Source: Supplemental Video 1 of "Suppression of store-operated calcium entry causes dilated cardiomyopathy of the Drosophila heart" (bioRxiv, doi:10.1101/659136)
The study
The authors use RNAi to knock down Stim or Orai, the main components of store-operated calcium entry, in the Drosophila heart, and examine heart contraction, myofibrils, development and lifespan.

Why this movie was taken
It is the control recording in a test of intravital fluorescence imaging as a way to measure adult heart contraction, alongside optical coherence tomography. The animal is an intact adult (five-day-old males were used) with tinC-GAL4 driven non-targeting control RNAi. Cardiomyocytes express tdTomato under the R94C02 enhancer (shown in grey); it marks the heart muscle and does not report calcium. The fly was briefly anaesthetised with CO2, glued dorsal side down to a coverslip, left to recover for 10 min, and imaged through the dorsal cuticle with a widefield sCMOS camera. Single panel. Acquired at 200 frames per second; playback is stated as slowed to 100. The printed clock runs from 0.000 to 2.990 s; about half of the file's 600 frames are distinct. Scale bar 50 µm.

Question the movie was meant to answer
How do the heart walls move over time in a control adult, and can heart width at relaxation and contraction be measured this way?

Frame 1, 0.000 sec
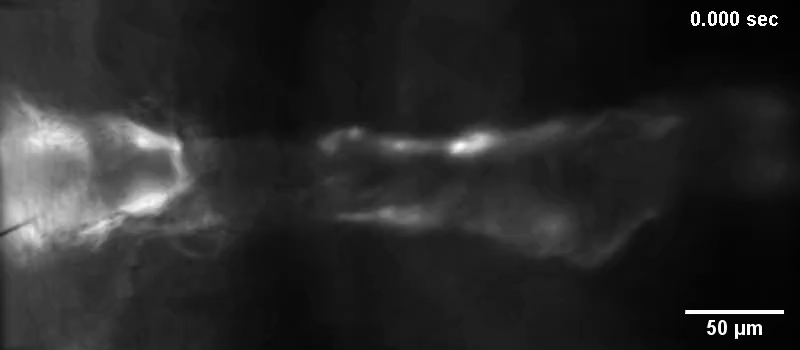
The adult fly heart is a muscular tube beneath the dorsal abdominal cuticle, with paired cardiomyocytes enclosing a lumen. It pumps haemolymph through an open circulation. From other work, the beat is myogenic: calcium enters, the sarcoplasmic reticulum releases more, and largely circumferential myofibrils narrow the tube. SERCA then refills the store, and the walls relax outward, helped by alary muscle attachments, as haemolymph enters through the ostia. Stim senses store depletion and opens Orai for refilling. The control RNAi should leave that pathway intact, so this animal supplies the baseline for wall movement.

Here tdTomato outlines cardiomyocytes on both sides of a dark lumen. The strongly labelled, tapering end closes across the midline in a transverse band, perhaps a valve or the edge of a chamber; it may be the conical chamber, though orientation is not given. Farther along, paired walls lie roughly 35 µm apart and diverge to about 70 µm. The weak stretch between them is probably muscle dimmed by overlying cuticle or lying out of focus, not a break in the heart.

The lumen is open, but one frame cannot tell relaxation from partial contraction. Because tdTomato does not report calcium, phase must be judged from wall movement, most readily where both edges are sharp.

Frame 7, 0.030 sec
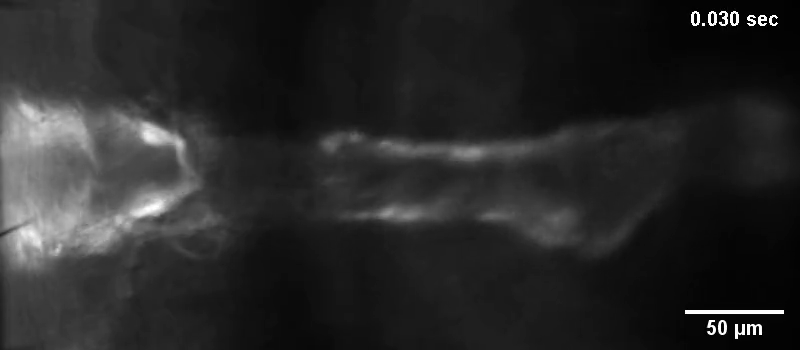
The heart is already at different phases along its length: its strongly labelled end is relaxing or filling while the more distant chamber starts to contract. Over these 30 ms the two bright muscle masses near the tapering end separate steadily from about 31 to 37 µm, and the transverse band shifts 2–3 µm toward the distant chamber. From about 15 ms, the distant chamber's walls move inward, narrowing the lumen where they begin to flare from roughly 42 to 33 µm. The narrower neck has only begun to follow, losing about 3 µm.

Circumferential myofibrils are probably shortening there after calcium release, while SERCA has lowered calcium at the other end. This could be one wave arriving late or a new beat starting distally; later frames should tell. Haemolymph pushed from the distant chamber could help filling, but the tapering end widened first. Dimming of the wall's bright spot probably reflects muscle shifting through focus.

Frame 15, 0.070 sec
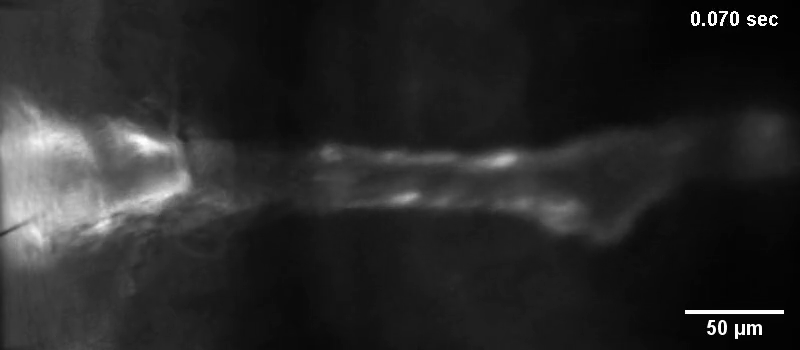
The heart is in systole, and contraction now reaches its strongly labelled end. The distant chamber keeps squeezing, with its widest part going from about 64 to 53 µm. The neck follows, narrowing steadily from roughly 34 to 21 µm. From about 0.045–0.050 s the tapering end's muscle masses also converge, from about 39 to 27 µm, and its transverse band begins to withdraw by a micrometre or two from the distant chamber, reversing the earlier widening.

This order favours a new beat entering from the distant side over a late-arriving wave from the tapering end. Excitation probably spreads between electrically coupled cardiomyocytes, triggering calcium release in turn. The dim stretch hides the wave's full path, so its speed is uncertain. The tapering end is probably shortening actively, since its band moves away from the contracting chamber, although pull from neighbouring tissue could contribute. This sequence should drive haemolymph toward the tapering end, but flow itself is not visible.

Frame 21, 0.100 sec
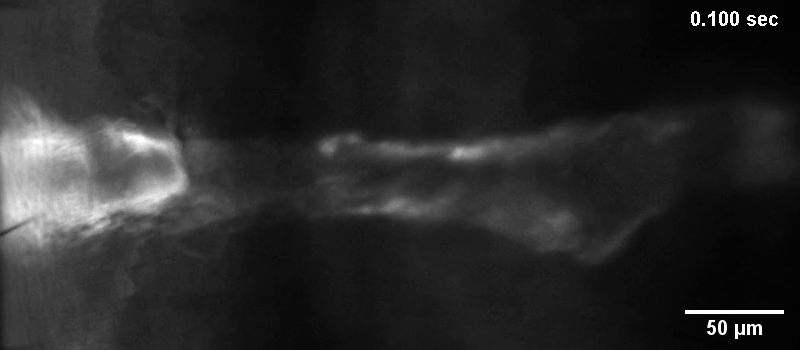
The distant chamber has passed its narrowest point and is relaxing, while the tapering end stays contracted. Its walls hold nearly still until about 0.080 s at a width of roughly 53 µm, then move outward to about 68 µm by 0.100 s. The neck follows, opening from roughly 20 to 30 µm, mostly after 0.085 s. The tapering end stays narrow, its transverse band slightly more withdrawn and rounded. Relaxation thus begins in the chamber that contracted first, supporting a beat that travels from there.

The distant cardiomyocytes are probably returning calcium to their stores through SERCA, freeing their cross-bridges. Elastic recoil and alary muscle pull could then spread the walls, drawing haemolymph in. Fluid displaced from the contracted end might also widen the chamber, although a closed valve would limit backflow; neither flow nor valve action is visible.

The brief hold gives a usable contracted width. The wall's bright spot fades and another appears nearer the tapering end, probably muscle moving through focus, so it cannot measure sliding along the tube.

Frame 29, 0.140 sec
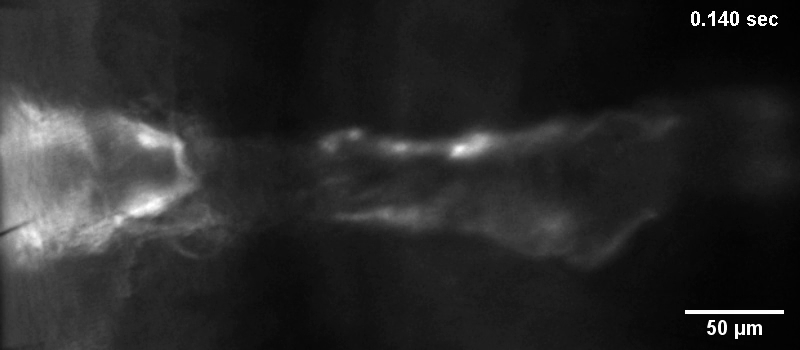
The heart is now in diastole along its visible length, with the tapering end the last part to let go. Its outer part starts opening at about 0.105 s, and from about 0.115 s its two muscle masses move apart, from about 28 to 33 µm by 0.140 s. Its transverse band edges a few micrometres back toward the distant chamber and changes from a thick, rounded cap to a thinner, straighter strip, probably as slackening muscle is stretched lengthwise. The distant chamber and neck are finishing their relaxation, mostly early in the interval; the neck regains its last 7 µm or so and is back near 35 µm.

The tapering end relaxes about 25 ms after the distant chamber, close to its roughly 30 ms lag at contraction onset. Each region therefore seems to stay contracted for a similar time, near 60 ms, with the beat passing along the tube. Calcium clearance by SERCA probably follows that order. Diastolic width is now measurable in the distant chamber. No new contraction is evident yet, so the beat interval remains unknown.

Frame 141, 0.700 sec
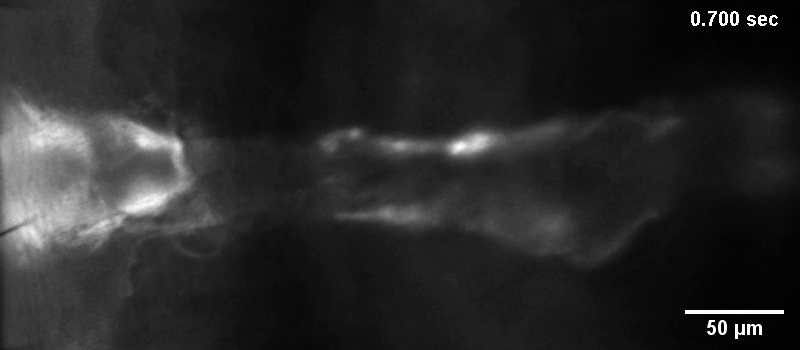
The heart is beating regularly: each squeeze starts in the distant chamber and reaches the tapering end last. The distant walls move inward from about 0.60 s and are narrowest near 0.65 s, with the neck again closing from roughly 34 to 22 µm. They are largely open by 0.68 s. The tapering end narrows and releases later, and is still letting go now.

Similar states recur about 0.14 s apart, or roughly seven beats per second, which would fit four beats since the last note. That is brisk for a resting fly; handling, warmth or the imaging light may contribute. Fly hearts can reverse beat direction, but this beat keeps it, so the same distal pacemaker region probably still leads.

The unchanged excursion suggests stores refill between beats, mainly through SERCA, with Stim and Orai probably replacing slower losses. The tapering end's widening at the start of the movie now looks like the tail of the preceding beat.

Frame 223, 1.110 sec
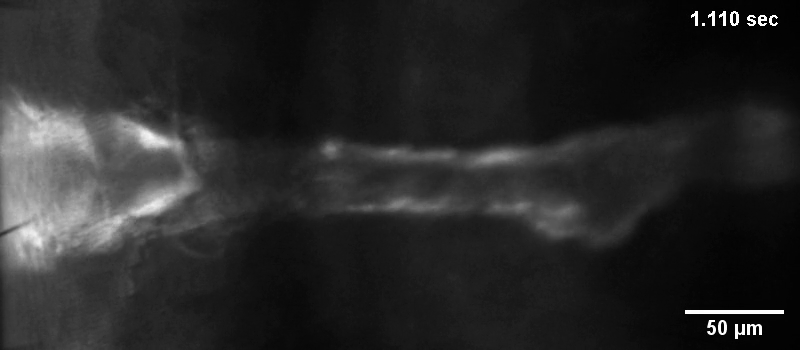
The heart keeps the same contraction order, but its rhythm becomes less regular. After the contraction near 0.65 s the neck rests open for about 0.11 s, roughly twice its usual pause, so the next contraction comes only at 0.825 s, an interval of 0.18 s. The following one comes near 0.98 s, about 0.155 s later, and at 1.110 s the distant chamber and neck are well into systole again. Small changes in pacemaker depolarisation could explain this, perhaps during recovery from handling or CO2.

Contraction depth varies a little too: the neck closes only to about 25 µm at 0.825 and 0.98 s, compared with 21–23 µm before. It reopens to about 36 µm by 1.04 s, stays open to about 1.08 s, and has narrowed to 25 µm and is still closing at 1.110 s. That quick closure fits abrupt calcium release onto ready myofibrils. The tapering end remains late, widest just after 1.09 s and only now beginning to narrow. The longer rest did not produce a deeper squeeze, so filling time alone does not set the stroke; tdTomato cannot show whether calcium release differed.

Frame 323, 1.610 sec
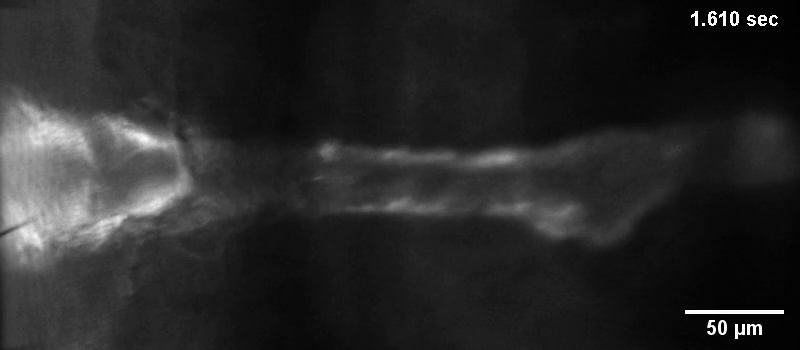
The heart has quickened without changing direction. The state near 1.470 s recurs by about 1.590 s, and contractions have come progressively closer, from about 0.135 to 0.12–0.125 s apart, which fits continued drift in the pacemaker.

The neck closes through 25 µm at 1.490 s to about 20 µm near 1.520 s, as deep as any contraction so far. It reopens only to about 34 µm around 1.560–1.575 s, some 2 µm short of its usual relaxed width, the distant chamber stops about 3–4 µm short, and the neck is closing again at 1.610 s. The tapering end stays contracted until about 1.560 s, when the distant chamber is already open. It is still widening as the distant walls start inward near 1.590 s, so successive waves now overlap along the heart.

Little diastolic rest remains: the neck is fully open for about 25 ms, compared with about 50 ms at the slower rate. The squeeze is undiminished, so calcium release is probably adequate, but the incomplete reopening suggests that the next beat arrives before recoil, filling or calcium uptake by SERCA is finished.

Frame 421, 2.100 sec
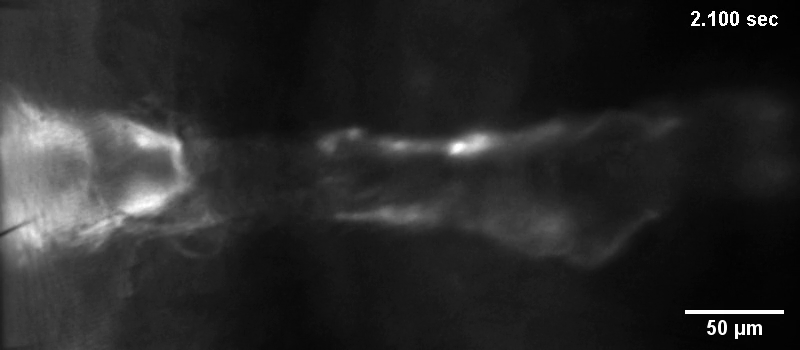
The pacemaker has sped up once more and then eased back. The shortest interval comes first, about 0.11 s between neck closures near 1.645 and 1.755 s, and the second of these contractions is shallow, reaching only about 25 µm. Beats then return to about 0.14 s, repeating the 1.960 s state at 2.100 s. The shallow squeeze after so short a gap probably reflects incomplete filling or calcium release that had not fully recovered, although similar shallow beats followed long gaps earlier.

In the slower beats the extra time goes mainly into diastole: the neck stays open near 36 µm until about 1.995 s, then narrows to 24 µm by 2.030 s and about 22–23 µm near 2.040 s. It reopens between about 2.050 and 2.080 s. Once triggered, calcium release and clearance probably run for a fairly fixed time, while the pacemaker varies the wait before the next trigger.

The wave still travels from the distant chamber. The tapering end's muscle masses are near their widest, about 36 µm, as the distant walls move inward; they remain close, near 28 µm, at 2.080 s and separate by 2.100 s. The neck therefore shortens by nearly 40% of its relaxed width, much as at the start, though calcium itself is not measured.

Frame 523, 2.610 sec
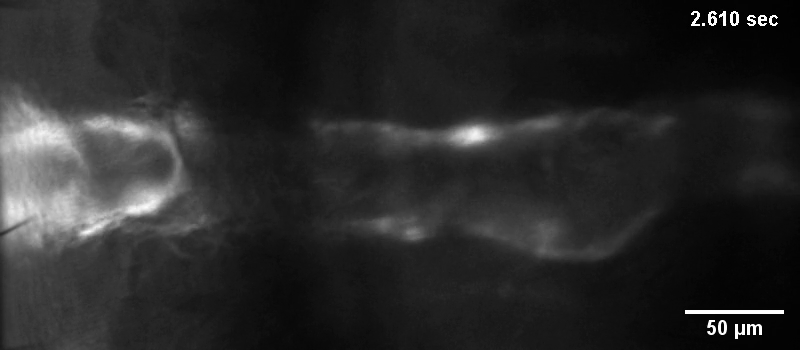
The heart has paused and then reversed its beat: the strongly labelled tapering end now leads the distant chamber. After the last distant-led beat, the neck rests open at 36 µm from about 2.08 to 2.185 s. The tapering end then bulges outward from about 2.185 s, the neck from 2.190 s and the distant chamber from 2.195 s. The neck reaches about 51 µm by 2.21 s, far beyond its resting width. The tapering end's outer part starts narrowing first, from about 2.205 s, followed by the neck and distant chamber from about 2.215 s, with the neck narrowest near 2.295 s. Later beats keep this order, the outer tapering end being tightest 40–50 ms before the neck, and at 2.610 s it is narrowing again while the distant chamber is open.

Surrounding cuticle stays still, so the bulge belongs to the heart. Because even the tapering end distends before it squeezes, haemolymph is probably being driven in from a part of the heart beyond the visible tapering end.

Known fly hearts alternate between two pacemaker regions. If this is the conical chamber, its pacemaker has probably taken over, perhaps through the glutamatergic input reported to start retrograde beats (cited in PMC10130661). The interval is now a steady 0.13 s. The neck moves between about 51 and 25 µm, so widths should be compared only between beats of the same direction.

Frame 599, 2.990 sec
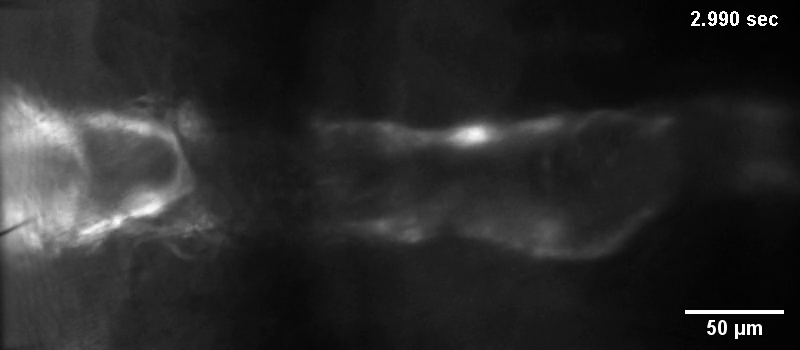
The reversed beat persists to the end, and the wave can now be followed inside the tapering end. That region's outer part narrows first and reopens by about 2.940 s, while the muscle masses beside the transverse band are still close together. The neck and distant chamber are narrowest only then, about 40–50 ms after the outer part, and reopen by 2.990 s as the tapering end starts narrowing again. This order and repeated lag favour one conducted wave over two independent beats. The 2.610 s state returns at about 2.870 s, fitting two beats of 0.13 s.

The neck moves from about 51 to 25 µm, shortening by about half compared with nearly 40% before reversal. Its contracted width is, if anything, 2–4 µm larger, so the gain comes from wider diastole, probably greater filling, rather than a tighter squeeze. The movement also has a new shape: the neck springs open within about 40 ms and then narrows without a pause over about 75 ms, so there is no flat relaxed phase and diastolic width is a brief peak. Wall width is thus measurable here in both phases, but fractional shortening depends on beat direction; comparison with Stim or Orai knockdown should account for that.

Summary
The fly heart pumps haemolymph when electrically coupled cardiomyocytes contract in sequence. From other work, calcium release starts each squeeze and SERCA uptake ends it. For the first two seconds, the distant chamber contracted first, then the neck 5–10 ms later, with the tapering end 20–30 ms behind the chamber. There were fifteen such contractions, the last near 2.04 s. Their intervals ranged from about 0.18 s (0.645–0.825 s) to 0.11 s (1.645–1.755 s). Contraction itself lasted about 50–70 ms at half depth, so the relaxed pause accounted for most of the variation.

The neck then rested open for about 0.1 s. From about 2.185 s the tapering end, then the neck and distant chamber, bulged outward beyond their resting positions within about 10 ms. The outer tapering end narrowed first, from about 2.205 s, and the neck was narrowest near 2.295 s. This was the first reversed beat, and the tapering end led every later one at a steady 0.13 s. The neck now swung between about 51 and 25 µm, instead of about 36 and 22 µm. Stim and Orai probably support refilling, but calcium was not measured.

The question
The walls move rhythmically inward and outward, as waves along the tube, and both phases can be measured where edges are sharp. The neck is relaxed, near 36 µm, at 0.000, 0.700 and 2.100 s, and contracted, roughly 20–25 µm, at the depth of each forward beat, for example near 0.075, 1.130 and 2.040 s. That is a shortening of about 30–45%. In reversed beats it goes from about 51 to 25 µm, roughly half, because the relaxed width is larger. The movie therefore answers clearly for the neck and distant chamber, but only partly for the whole heart: the dim stretch hides some walls and muscle moves through focus. One control cannot establish agreement with optical coherence tomography or normal variability.

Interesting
1. The leading end reversed after a pause of roughly 0.1 s. The distal pacemaker may have fallen silent, letting the other take over. I am confident of the reversal, less so of the cause; recovery from CO2 is possible. The study's recording of a Stim RNAi adult also changes its leading end within three seconds, so the switch is not peculiar to this fly. Longer recordings with GCaMP and silenced glutamatergic input would test the cause.

2. The whole visible heart distended before the first reversed contraction, starting at the tapering end, and its later peaks were sharp without plateaus. Haemolymph driven from a part of the heart beyond the visible tapering end probably stretches it. Similar or slightly larger contracted widths then imply a larger local stroke from extra filling. Surrounding cuticle did not move, which argues against a body movement, but pull from attached muscle is not excluded; confidence is moderate. Bead tracking with optical coherence tomography would test it.

3. The fastest beats, near 1.5–1.65 s, closed fully but reopened about 2 µm less, and the beat after the shortest interval was shallow. Short intervals may cut off relaxation, filling or calcium recovery. Two beats near 0.825 and 0.98 s were also shallow after long or ordinary gaps, so interval is not the only influence. Confidence is low to moderate; optical pacing with calcium imaging, with and without SERCA or Stim knockdown, would distinguish these.

